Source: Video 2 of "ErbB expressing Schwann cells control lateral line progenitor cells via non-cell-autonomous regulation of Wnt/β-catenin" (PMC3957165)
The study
The lateral line is a row of sense organs (neuromasts) along the fish's flank, joined by a chain of interneuromast cells, which are progenitors. The authors compare larvae with and without Schwann cells along the lateral line nerve, to ask how ErbB signalling and these glia affect the progenitors.

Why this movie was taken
It is the control for a similar time-lapse of larvae lacking these Schwann cells. The larva is an anaesthetised control, Tg(SqET20:gfp) with a cldnb-driven histone-mCherry, mounted in agarose at 28°C and filmed by confocal microscope with a 40X water objective. Green: EGFP in interneuromast cells and in neuromast mantle cells, which form a ring around unlabelled hair cells in a mature neuromast. Red: nuclei (histone-mCherry); the paper does not say which tissues the many red nuclei belong to. Single panel. The caption gives one frame every 7 min, from about 48 to 72 h after fertilization; 123 frames at that interval cover only about 14 h, so exact times are unsure. No clock or scale bar.

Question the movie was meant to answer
How do the green interneuromast cells behave over time in a control larva?

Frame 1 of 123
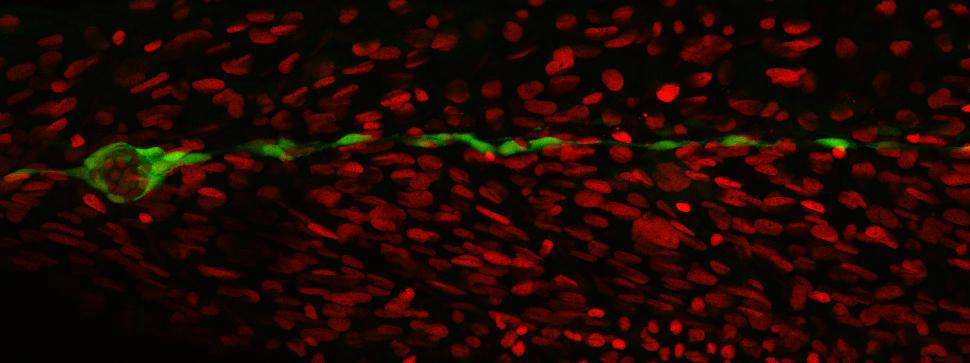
The lateral line senses water movement through neuromasts, in which mantle and support cells surround mechanosensory hair cells. From other work, a migrating primordium lays down these organs along the flank and leaves between them a thin chain of interneuromast cells. These progenitors lie beside the lateral line nerve and its Schwann cells, and can later proliferate and build additional, intercalary neuromasts. Earlier studies found that fish lacking these glia or ErbB signalling form extra neuromasts too early, suggesting that the glial environment restrains the progenitors. This control asks what the chain does when Schwann cells are present; neither nerve nor glia is labelled here.

At the start, one neuromast is already organised: EGFP-positive mantle cells ring a core of EGFP-negative cells with clustered nuclei, presumably hair and support cells. From it the interneuromast cells extend as a mostly single-file strand, their spindle-shaped bodies linked by fine processes, as the close-up shows for two neighbours. Some crowd together midway along the chain, but none have formed a rosette or a second organ. The chain therefore looks like undifferentiated progenitors, though one frame cannot show whether they are quiescent. The many surrounding histone-mCherry nuclei probably belong largely to skin.

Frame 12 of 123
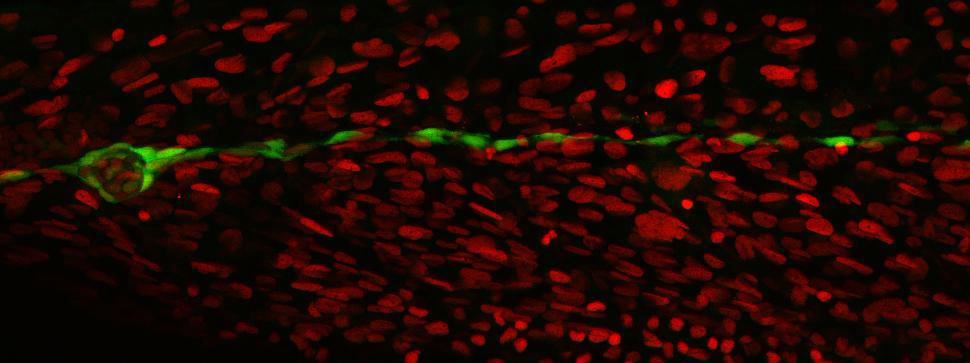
Over roughly 75 minutes, the interneuromast cells remain a thin, linked chain, but they are not static. In the crowded stretch midway along it, what looked like one long, bent EGFP-positive body resolves late in the interval into two shorter bodies joined by a thinner bridge, the one nearer the neuromast thicker and brighter. Most likely, overlapping neighbours slid along one another and changed shape, as motile, adherent progenitors can. A division is unlikely, because no EGFP-positive cell rounds up with condensed chromatin in any of the frames, taken 7 min apart. The brightening may reflect cell thickness or focus rather than stronger reporter expression.

Elsewhere the cells keep their spacing and spindle shapes, and none gather into a rosette. The mantle cells still ring the neuromast core.

On the head side of the neuromast, a dim mass of small, packed nuclei without EGFP begins to enter, dorsal to the chain. It looks like a compact epithelial cluster rather than scattered skin, possibly a second lateral line primordium.

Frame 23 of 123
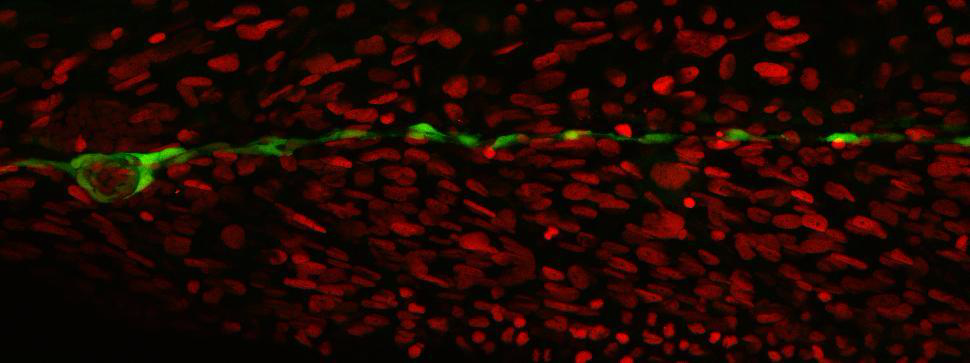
A compact mass of small nuclei advances from the head side until it lies just dorsal to the neuromast. It moves as one body, while the skin nuclei hardly shift, so it is probably the second primordium, which in other work travels from head to anus and deposits secondary neuromasts beside the primary ones (PMC4823859). It carries almost no EGFP, so it is not built from the labelled chain.

The interneuromast cells keep remodelling their contacts in a single chain. In the crowded stretch, the body nearer the neuromast becomes more compact and joins its neighbours through a narrower bridge. Farther along, one spindle-shaped cell keeps a fine process extended away from the neuromast, probably maintaining contact between progenitors.

In the second half, a small, bright histone-mCherry body turns up at successive places along the outer chain, jumping as much as two neuromast widths in 7 min. It sits briefly beside that progenitor, whose neighbouring elongated nucleus stays intact. A dead-cell fragment carried by an unlabelled phagocyte would behave this way; a mitosis would not.

I see no clear progenitor division and no rosette, and the mantle cells still enclose the core.

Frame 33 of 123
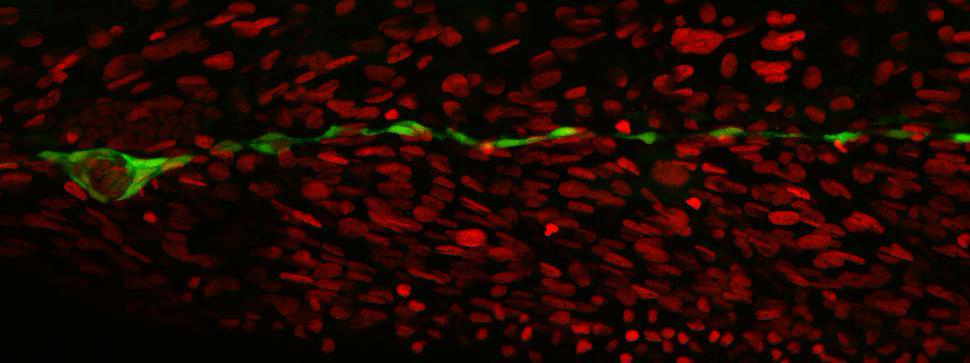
The presumed second primordium slides past the neuromast on its dorsal side, its front overtaking the organ while the tightly packed nuclei stay together. Beneath it, the mantle cells take on a more triangular outline. The passing tissue may press or tilt the organ, although focus could contribute. The EGFP-positive link to the first interneuromast cells fades, whereas on the head side one progenitor slides right up to the mantle ring, leaving little label behind it.

Elsewhere the interneuromast cells lengthen along the strand and close gaps rather than gathering. In the crowded stretch, the humped body, perhaps two overlapping cells, flattens into a longer spindle. The pair just beyond it, first separated by a dark gap, becomes bridged by a thin process within about half an hour and then lies almost end to end. This probably reflects protrusion and adhesion between neighbours, with no rounded EGFP-positive cell or mitotic figure seen.

The small bright histone-mCherry body moves away from the more distant progenitor, into tissue ventral to the chain, within about half an hour. That progenitor and the nucleus against it persist, so neither was its source. The chain still shows no rosette.

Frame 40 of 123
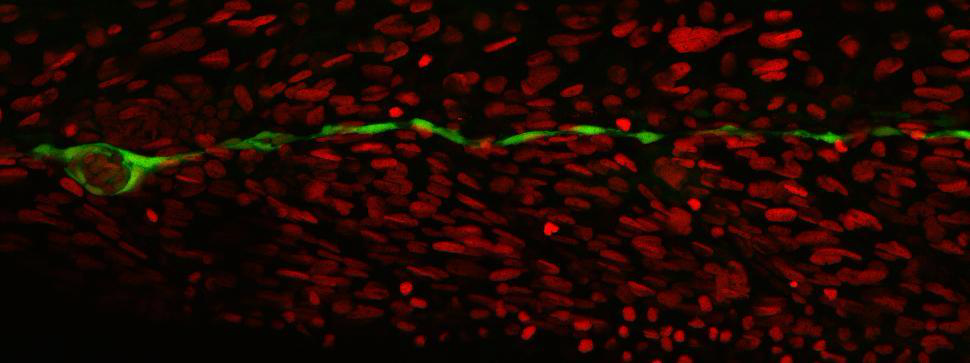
Two interneuromast cells at the bend of the chain slide apart over about 50 minutes, spreading along the strand instead of clustering. What looked like one bright EGFP-positive body soon shows two lobes. The lobe nearer the neuromast then lengthens toward the organ and meets its dimmer neighbour, while the other stays at the bend, and a narrow bridge still joins the two. The lobes appear without rounding or condensed chromatin, so overlapping cells separating is likelier than a division.

Farther along, another progenitor shifts the opposite way, away from the neuromast, and its tip nearly reaches the next cell. Movement in both directions argues against collective migration of the chain and suggests local rearrangement, with adhesion holding it together.

The second primordium contrasts with this: its whole mass keeps moving one way, and its front passes beyond the neuromast to lie dorsal to the first interneuromast cells. These neither join it nor follow it. The mantle cells still enclose the neuromast core, and no rosette has begun in the chain. The control progenitors thus remain motile without assembling an organ.

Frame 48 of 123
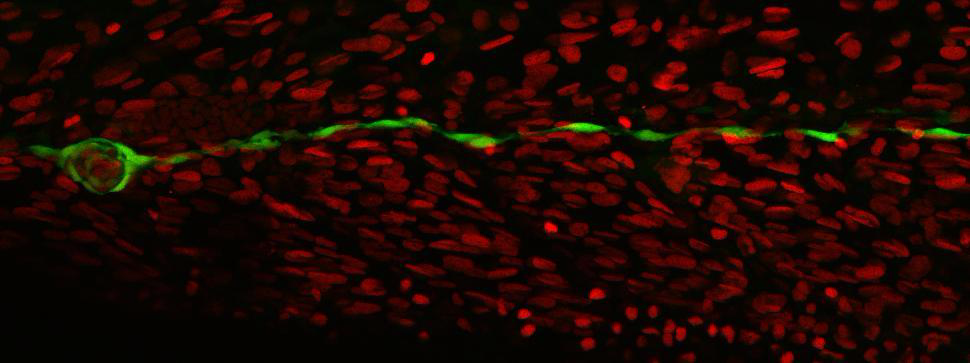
One interneuromast cell just beyond the bend changes partners, leaving its farther neighbour and joining the one nearer the neuromast. Over about the first half hour its EGFP-positive body slides toward the organ and fills the dark gap there. It then slows and shortens into a compact, bright spindle, while its link to the cell left behind thins almost to nothing. A cell pulling in its rear while adhering at its front would look like this, and the brightening probably reflects a thicker cell.

Farther along, the next few progenitors mostly hold their positions and probe with fine processes, but a dim one near the far end shifts clearly toward the neuromast.

The second primordium advances as a block into the territory of the first interneuromast cells, staying on their dorsal side. As most of it clears the organ, the mantle ring looks rounder and an EGFP-positive cell is again visible on its tailward side, supporting a temporary tilt, pressure or focus change rather than detachment. With no clear mitosis or rosette, the progenitors are still exchanging contacts without adding an organ.

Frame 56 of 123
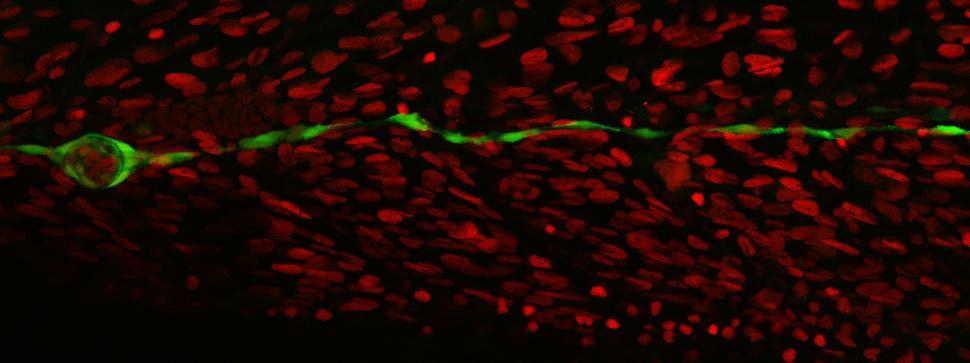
The interneuromast cells keep redistributing along the chain, and two earlier rearrangements prove reversible. Over nearly an hour, the compact spindle beyond the bend lengthens and shifts back, restoring a thin EGFP-positive link to the neighbour it had left. At the bend itself, the long cell that had slid toward the organ draws back, overlaps the cell that had stayed there, and the two become one short, angular, bright body within about 35 minutes. Only a fine bridge now joins it to the thicker cells nearer the organ. Two processes lying side by side during the retreat show that this is overlap, not one cell shortening.

Farther along, a progenitor's faint, beaded process thickens into a clear extension away from the neuromast, consistent with protrusion being reinforced by cytoplasm.

The second primordium leaves the organ behind and now lies along the dorsal side of the first progenitors. In its wake a faintly EGFP-positive cell appears, possibly a trailing cell that will link secondary organs. A dark gap separates the cells beside the old organ from the next group, but may be only thinning below detection. With no mitotic figure or rosette, back-and-forth motility still produces no organ from the chain.

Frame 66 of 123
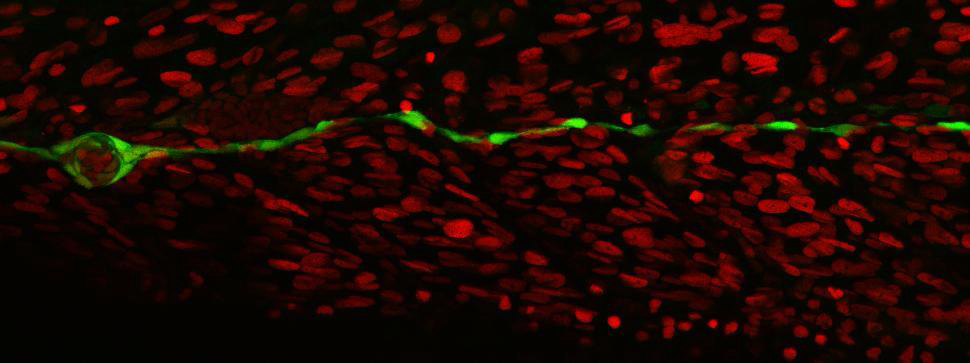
One interneuromast cell far from the neuromast moves its body toward the organ, closing on the neighbour that had been extending a process toward it. Within about 15 minutes its slender EGFP-positive part thickens into a compact body overlapping a histone-mCherry signal, probably its own nucleus. The body slides quickly for roughly half an hour, then slows and lengthens, leaving only a fine process to the cell behind. The neighbour's extension may have served as a track. The compact phase could hint at division, but the cell stays single and shows no mitotic figure.

The second primordium keeps advancing as a compact, EGFP-poor mass a little over two neuromast widths long, and the progenitors beneath now lie pressed along its ventral edge. They flatten into a thin sheath but do not enter it. Behind it, a faint EGFP-positive cell stays as a separate trail dorsal to the old chain.

Beside the older organ, a thin process now bridges the earlier dark gap, arguing against a lasting break. Just beyond the bend, two progenitors shorten into brighter bodies but stay joined. With the mantle ring intact and no rosette in it, the chain still rearranges without building an organ.

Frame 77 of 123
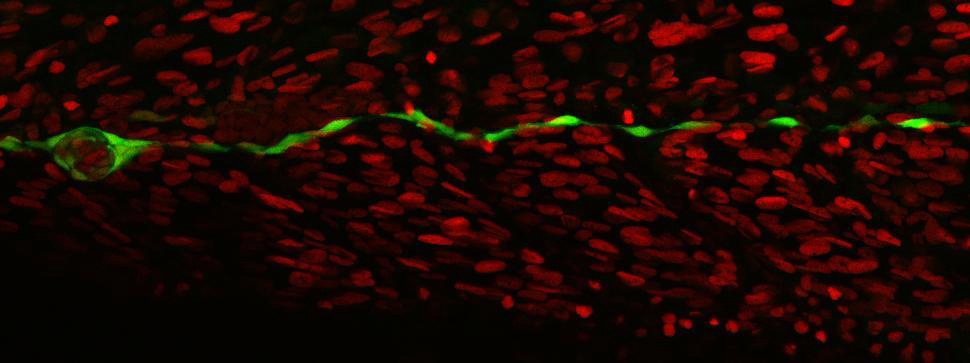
The second primordium begins to leave tissue behind: its rear nearly stops dorsal to the first stretch of chain, while its front keeps moving tailward and the mass stretches to about two and a half neuromast widths. A faint EGFP edge starts to appear on its head side, probably the first cells there switching on the mantle-cell reporter. Beneath the stalled part the progenitor chain, nearly straight here earlier, now sags ventrally. In other work secondary neuromasts displace primary interneuromast cells ventrally in just this way (PMC4823859).

At the far end, two interneuromast cells move toward each other. Over about 75 minutes the bright, outermost cell glides toward the neuromast, slowly for the first half hour and then faster, trailing a fine process. Its dimmer neighbour shifts the opposite way, mostly in the second half, and its link to the nearly stationary cell behind thins. The bright cell comes to overlap a histone-mCherry nucleus, but no mitotic figure appears.

Near the organ, a progenitor thickens and extends toward the bend, whereas the cell at the bend flattens. No rosette forms in the chain, and the mantle cells still surround the older organ's core.

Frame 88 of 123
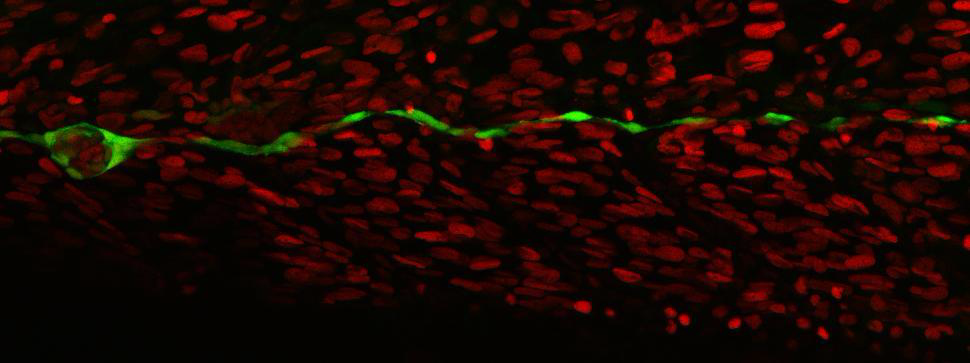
The second primordium is depositing an organ. Its stalled rear part rounds up beside the chain and gains a thicker EGFP edge on its head and dorsal sides, while the leading nuclei stretch away tailward and reach the bend. The deposit is therefore a young neuromast arising from this migrating tissue, with mantle-type reporter coming on in place. The labelled chain cells do not gather into it; they lie along its ventral side, pushed into a bow.

At the far end of the chain, the earlier convergence reverses. The bright outermost cell first stays compact and nearly still for about half an hour, then lengthens and shifts away from the neuromast, while its dimmer neighbour moves the opposite way, widening the gap. Contact here is no lasting commitment. The histone-mCherry nucleus overlapping the bright cell barely moves while the EGFP-positive body slides across it, so it probably belongs to a surrounding cell and is not evidence of division.

Nearer the organ, a thick progenitor draws apart from the neighbour toward the bend until only a faint link remains. With the mantle ring intact, motility keeps redistributing the progenitors without building an organ from them.

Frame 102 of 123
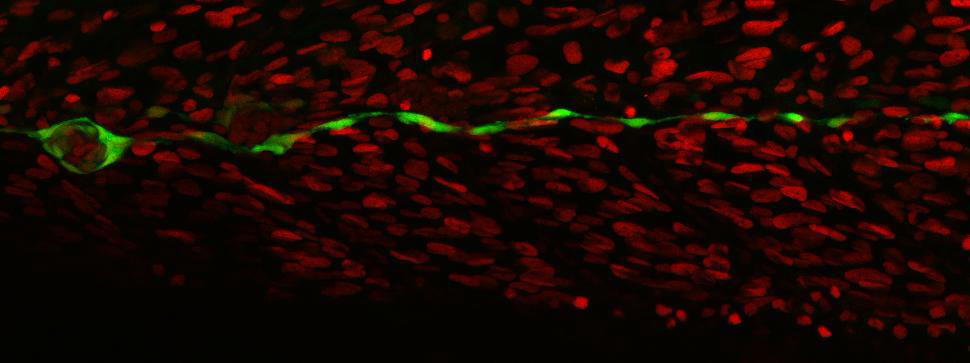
The second primordium splits in two. A compact neuromast stays near the older organ, its nuclei now arranged around a centre, while the smaller leading mass separates and comes to lie dorsal to the bend, more than two neuromast widths ahead. The nuclei bridging them thin out and break up. EGFP continues to rise along the new organ's head and dorsal edge, so it is maturing in place rather than coming into focus. The labelled chain bows beneath it without visibly contributing cells.

Beyond the bend, two interneuromast cells approach and partly separate again. Over about the first 50 minutes, the short progenitor in the dip moves away from the neuromast while its brighter neighbour slides toward it. The bright cell then nearly stops, whereas the short one stretches out and pulls its EGFP-rich body back, probably because its leading protrusion switched ends.

Nearer the organ, the faint link left by separating progenitors thickens again within about half an hour, so that separation was also reversible. Farther out, one cell stays still for about an hour, then shifts quickly away from the neuromast as a compact body, with no mitotic figure.

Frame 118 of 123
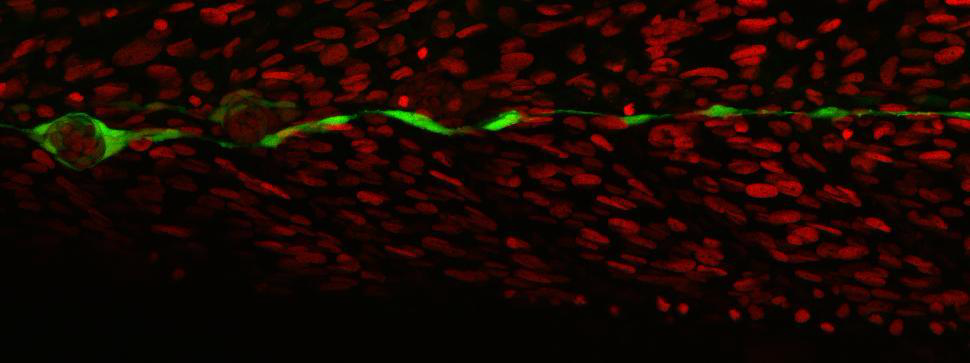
Interneuromast cells now converge in the dip of the chain. Over about 50 minutes the brighter cell spreads toward the neuromast while its short neighbour lengthens the other way. Their EGFP then merges into one thick body, joined only by a fine process to the next cell out, and the long cell on the organ side loses most of its contact. Two overlapping progenitors seem likelier than fusion, and earlier contacts of this kind reversed. Farther out, two more progenitors overlap, with no mitotic figure.

Beside the older organ, one progenitor slides toward the mantle cells and meets them late, leaving a thin link behind.

The newly deposited secondary neuromast matures in place: its EGFP edge brightens steadily into a cap around the packed nuclei, as mantle cells would form. A faint EGFP strand runs from it back toward the older organ, dorsal to the first chain, and probably consists of interneuromast cells trailed by the second primordium. The leading remnant of that primordium stays dorsal to the dip with little further advance. The fish is thus adding an organ by deposition while the nearby progenitors form none.

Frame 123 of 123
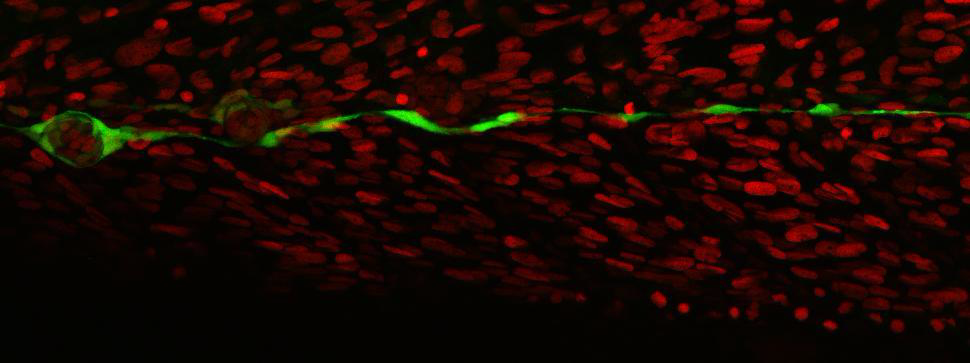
The interneuromast cells end the movie still probing and rearranging, in a chain that remains strand-like. In the dip, the thick EGFP-positive body lengthens toward the neuromast over about half an hour. It narrows the gap to the long cell on the organ side, which keeps a faint tail reaching toward it, so contact is probably being renewed. A brighter lobe becomes more distinct at the thick body's outer end, which supports two overlapping progenitors over fusion. Farther out, the progenitors change shape only slightly, and none visibly divides.

The progenitor that reached the mantle cells stays against them. The secondary neuromast keeps its EGFP cap, and the leading remnant of the second primordium still sits dorsal to the dip.

Across the movie, these control progenitors slide in both directions, lengthen, shorten and exchange contacts, but no rosette arises from the chain. The one new organ was brought in by the second primordium, which passed the old neuromast and deposited it beside the chain. The progenitors are motile without forming an organ, consistent with restraint by Schwann cells. Only comparison with larvae lacking those glia can test that.

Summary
Neuromasts sense water movement. Mantle cells enclose their sensory core, and interneuromast progenitors link one organ to the next. At 7 min per frame the movie lasts about 14 h, less than the caption's stated range, so times are approximate.

At the start, one organised neuromast is joined to a thin progenitor chain. Throughout, progenitors slide both ways along it, overlap, separate and exchange contacts. Many contacts reverse, including two near the bend (about 4–6.5 h) and one at the far end (8–10 h). Protrusion, adhesion and rear retraction probably drive this. The mantle ring persists, and the chain stays strand-like to the end.

Meanwhile a compact, EGFP-poor mass of nuclei, almost certainly the second primordium, enters from the head side within the first 1.5 h. It passes dorsal to the neuromast at about 2–5 h and advances tailward at roughly 0.6 neuromast widths per hour. Its rear stalls from about 8 h and gains an EGFP edge. By 10–11 h it has split into a deposited secondary neuromast and a smaller leading mass, which halts dorsal to the dip. The progenitor chain bows ventrally beneath the new organ.

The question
The movie answers this for one control larva. Interneuromast cells stay a thin, linked chain but are motile: they slide in both directions, change shape and exchange contacts, and no rosette arises from them. Frames 1, 33, 56, 88 and 123 show the persistent chain. Frames 33–56 show separation and rejoining near the bend, and frames 66–88 approach and separation at the far end.

Proliferation is at most slight. The chain shows a similar number of EGFP bodies (about 10–15) throughout, its EGFP area rises by only about a quarter, and I saw no progenitor mitosis. In the companion movie of larvae lacking these Schwann cells, filmed from a younger age, the EGFP area of the chain grows about fourfold within 7 h and cells pile into clusters. A skin-cell mitosis is easily seen there at the same frame interval. Nuclei in the control chain are still hard to assign, so a rare division could be missed. The new organ (frames 77–123) does not count against restraint, because it comes from the second primordium. One larva per condition, filmed at different starting ages, fits restraint by Schwann cells but does not prove it.

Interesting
1. *A second primordium passes and deposits an organ.* Packed nuclei can be followed from frame 12 through 33 and 66 to the split at frames 84–98. In other work this primordium travels from head to anus and leaves secondary neuromasts beside primary ones (PMC4823859). I am confident of the migration and deposition, and nearly so of the identity. A few chain cells could still contribute; photoconverting the primordium or the chain, then tracing them, would test this.

2. *The chain bows ventrally beneath the new organ (frames 66–88).* In other work, this displacement separates primary interneuromast cells from Schwann cells and releases them to form intercalary neuromasts later (PMC4823859). The bow may be the first step of that release, but no progenitor activates before the movie ends. Labelling the glia and measuring distance, then following the same cells for several days, with and without ablation of the primordium, would test it.

3. *Progenitors reverse direction yet mostly stay linked.* Quiescence here seems to mean not dividing or differentiating, rather than not moving. They may balance opposing protrusions against adhesion, possibly along the nerve. I am confident of the reversals, but not of the mechanism. Membrane, actin and cadherin reporters with a labelled nerve, plus local adhesion disruption, would test it.

